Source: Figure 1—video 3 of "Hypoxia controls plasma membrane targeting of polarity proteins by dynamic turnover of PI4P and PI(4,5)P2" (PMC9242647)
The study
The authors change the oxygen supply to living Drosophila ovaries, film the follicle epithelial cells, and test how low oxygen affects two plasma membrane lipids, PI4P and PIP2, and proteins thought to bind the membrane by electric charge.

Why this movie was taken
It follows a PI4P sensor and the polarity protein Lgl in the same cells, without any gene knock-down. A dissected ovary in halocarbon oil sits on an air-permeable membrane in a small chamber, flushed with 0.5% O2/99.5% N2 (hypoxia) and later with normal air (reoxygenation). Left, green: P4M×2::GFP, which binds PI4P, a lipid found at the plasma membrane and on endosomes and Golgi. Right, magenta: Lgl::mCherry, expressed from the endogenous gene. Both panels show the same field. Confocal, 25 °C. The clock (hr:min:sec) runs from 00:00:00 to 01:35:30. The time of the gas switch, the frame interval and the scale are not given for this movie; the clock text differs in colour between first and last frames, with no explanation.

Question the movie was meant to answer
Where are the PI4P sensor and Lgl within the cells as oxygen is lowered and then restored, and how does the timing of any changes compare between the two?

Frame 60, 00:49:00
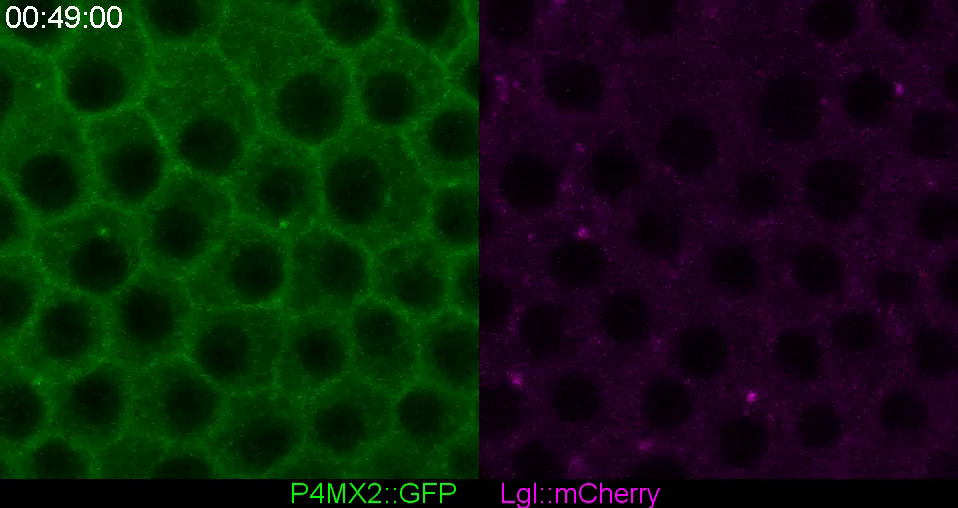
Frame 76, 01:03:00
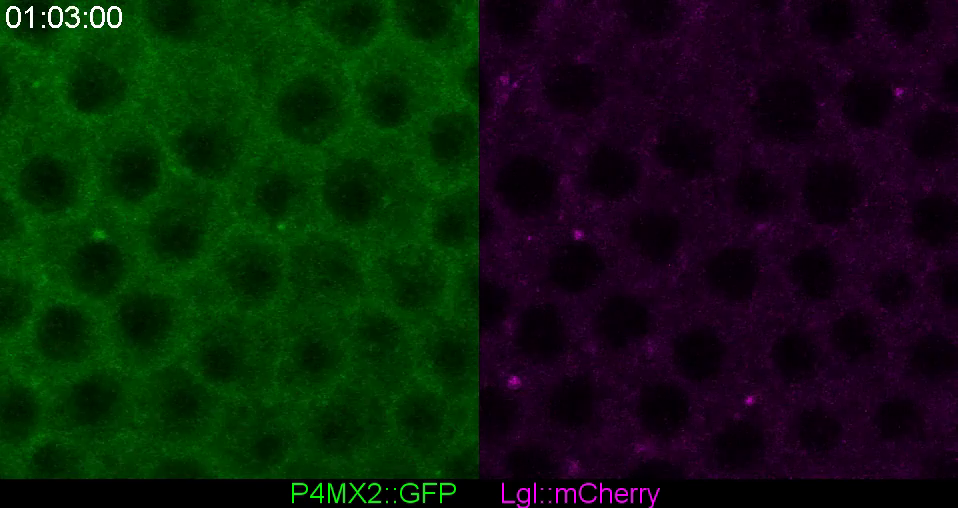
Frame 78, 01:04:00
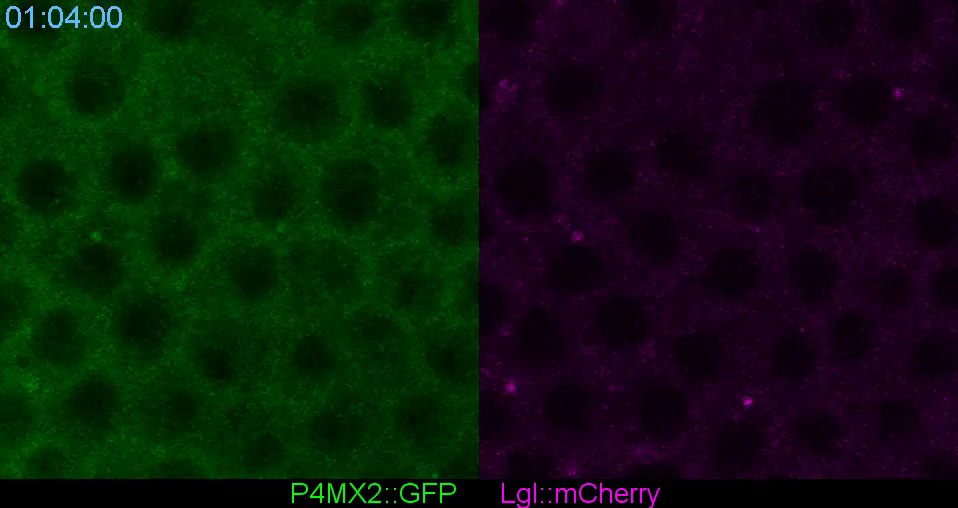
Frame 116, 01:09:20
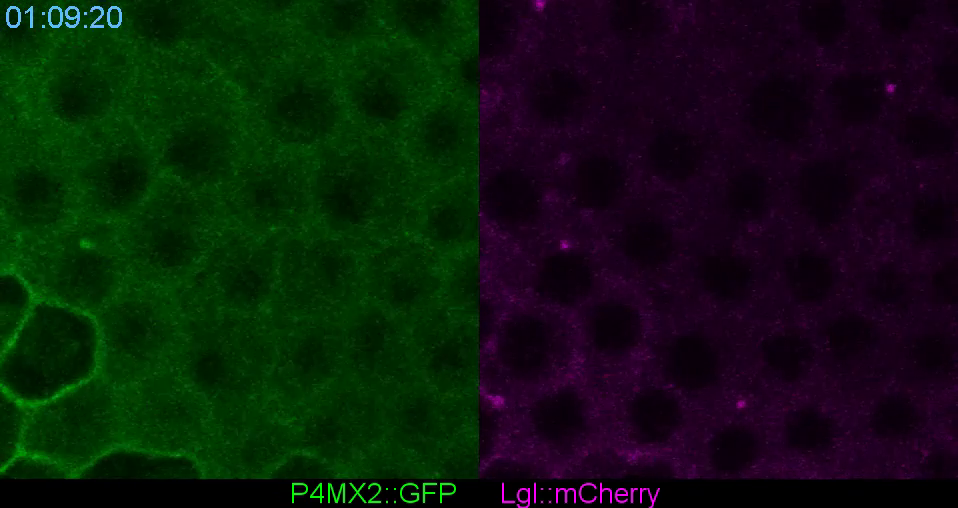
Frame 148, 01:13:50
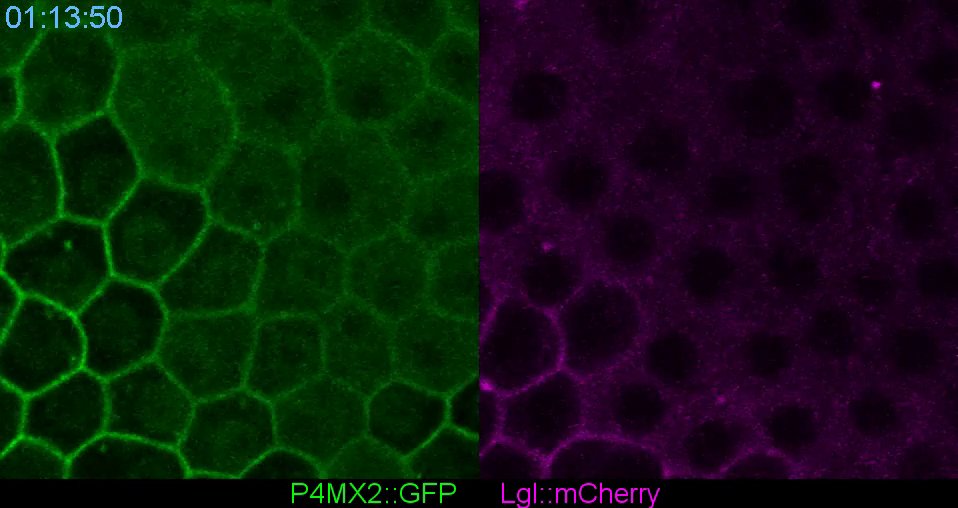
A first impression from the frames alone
PI4P returns in a near all-or-none way, one cell at a time. Frames: one cell gains a complete strong outline and clears its cytosol of sensor within about two minutes (about 1:05:50-1:07:30), while touching neighbours stay fully cytosolic for several more minutes. Known: follicle cells are joined by gap junctions, and some by somatic ring canals from incomplete cytokinesis. Inference: a smooth oxygen gradient would need a sharp cellular switch to give such contrast. Candidates are a mitochondrial restart threshold, positive feedback between ATP and PI kinases, or closed junctions that stop neighbours sharing small molecules. Early clusters might be ring-canal siblings.

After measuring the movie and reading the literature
Touching cells can regain membrane PI4P minutes apart
When air returns to an oxygen-starved fly ovary, about a third of touching cell pairs regain a membrane lipid signal at least two and a half minutes apart; single cells change sharply in two related movies but only gradually in this one.

What could not be tested comes first. No movie shows ATP, oxygen or mitochondrial potential together with the lipid sensor in follicle cells, and nothing marks junctions or sibling cells. The cause of the pattern is therefore open.

The pattern itself is real. When air returns, the PI4P sensor leaves the cytosol and goes back to the membrane in a cell-by-cell order. The lower-left cell reaches half-clearance about 250 s after the switch; three touching neighbours follow at 523-597 s, their cytosol still brightening as the first one empties. Early and late cells share each frame, so focus, bleaching and the brightness step at the switch cannot make the contrast. In this movie 30 of 75 touching pairs are at least 150 s apart, and 45 are closer.

The near all-or-none part does not hold here. An outline appears quickly, but the first cell needs about 6 min to clear and its membrane brightens steadily. Across 35 cells the width is a median 204 s, and about half of the drop is complete 2 min after the steepest point. Faint outlines spread over the field earlier.

Two sibling movies are sharper: one with the same PI4P sensor (25 cells) and one with a PIP2 sensor (39 cells). Median widths are 104 and 92 s, while times across the field span about 9 and 12 min. Touching pairs at least 150 s apart number 18 of 56 and 29 of 92; midway, the early cell is a median 90-92% cleared and the late one 8-20%. Even so, 146 of 223 pairs over three movies are closer than 150 s.

A smooth oxygen front is a serious rival. A straight one explains 36-55% of the timing of steepest change and would cross a cell in 80-133 s, close to the sharp widths; a curved one explains 59-76% of half-times. Later cells are slower in both PI4P movies but not in the PIP2 movie. Neighbours are more alike than shuffled residuals predict, which fits sibling patches or a complex front; a second neighbour test is significant in only one movie.

I infer, at 0.5, a steeper step within each cell. HEK cells whose PI4P returns before detectable ATP warn against a simple high-ATP gate.

The nearest paper opened is the source. It pictures mixed fields (Fig 1A) but uses them to order two sensors and plots averages; its Discussion does not treat cell-to-cell timing. What is new is measurement, not mechanism, and the authors' earlier hypoxia papers were not read.

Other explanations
1. Smooth oxygen front plus an ordinary graded response, 0.35. For: spatial order in all three measured movies, front-crossing time close to cell width, graded main movie. Against: residual spread, and pairs about 90% versus 8-20% cleared in Fig 1 videos 1 and 2. Oxygen was not measured.

2. Coupled patches (ring-canal siblings or open junctions) recover together, 0.1 as main cause. For: touching cells are closer in half-time than position plus shuffled residuals predict: median 61 vs 97 s (p=0.002), 89 vs 136 s (p=0.016), 72 vs 167 s (p<0.001). Against: a front more complex than quadratic gives the same; excess near-simultaneous pairs (30 s or less) are absent in Fig 1 video 1 (p=0.59; 0.04 and <0.001 in the others); the residual neighbour correlation is significant only in Fig 1 video 2 (p=0.002; 0.23 and 0.22 elsewhere). Nothing marks siblings.

3. Junctions closed in hypoxia: untested. PMC2631599 says acid pH is among treatments altering follicle dye-coupling, but contrast between cells does not show closure, since local ATP use could outpace exchange. The neighbour similarity in rival 2, if real, speaks against full isolation.

4. Positive feedback in PI4P synthesis: cannot be separated from an energy step here.

5. Artefact (focus, display, splice), under 0.05: duplicates and the brightness step are at known frames; early and late cells share each frame; it repeats in two movies.

6. Cell size sets the order: no (rho -0.19, 0.18, 0.12).

7. Cells that lose the signal early recover late: rho 0.15, -0.35, -0.54 (p=0.46, 0.11, 0.001); significant in one of three movies, so unsettled.

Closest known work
Nearest, opened: PMC9242647 (source). Same movies; reports recovery and sensor order, pictures mixed fields. Left as new: measured onset differences between touching cells and single-cell steepness, in three movies. No new mechanism.
PMC2631599 (opened, passages): follicle cells have innexins 1-3 and intercellular bridges; oocyte-follicle dye-coupling; no hypoxia or lipids.
Search listings only: PMC7341674, PMC4302609 (follicle bioelectric patterns); PMC12259129 (preprint, ring canals in fly fat body).
The authors' earlier hypoxia papers (Dong 2015, Dong 2020, Lu 2021) did not appear in searches and were not read; they may show patchy Lgl recovery.

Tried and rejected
A first registration script failed. The sigmoid fit of the first cell failed (no plateau before decline), so a hand-placed disc was used. Main-movie sigmoid widths are inflated by a slow tail, so drop/maximum slope is the main measure; the same measure finds steeper steps in both sibling movies. Membrane contrast mixes neighbours that share an edge, so cytosol clearance was the cell-specific signal. Correlation with cytosolic sensor level failed in two movies (NaN) and was not significant in the third (rho -0.31, p=0.17). Cell size does not predict order. All-or-none recovery in the main movie was rejected. Fig 3 video 1 was not measured.

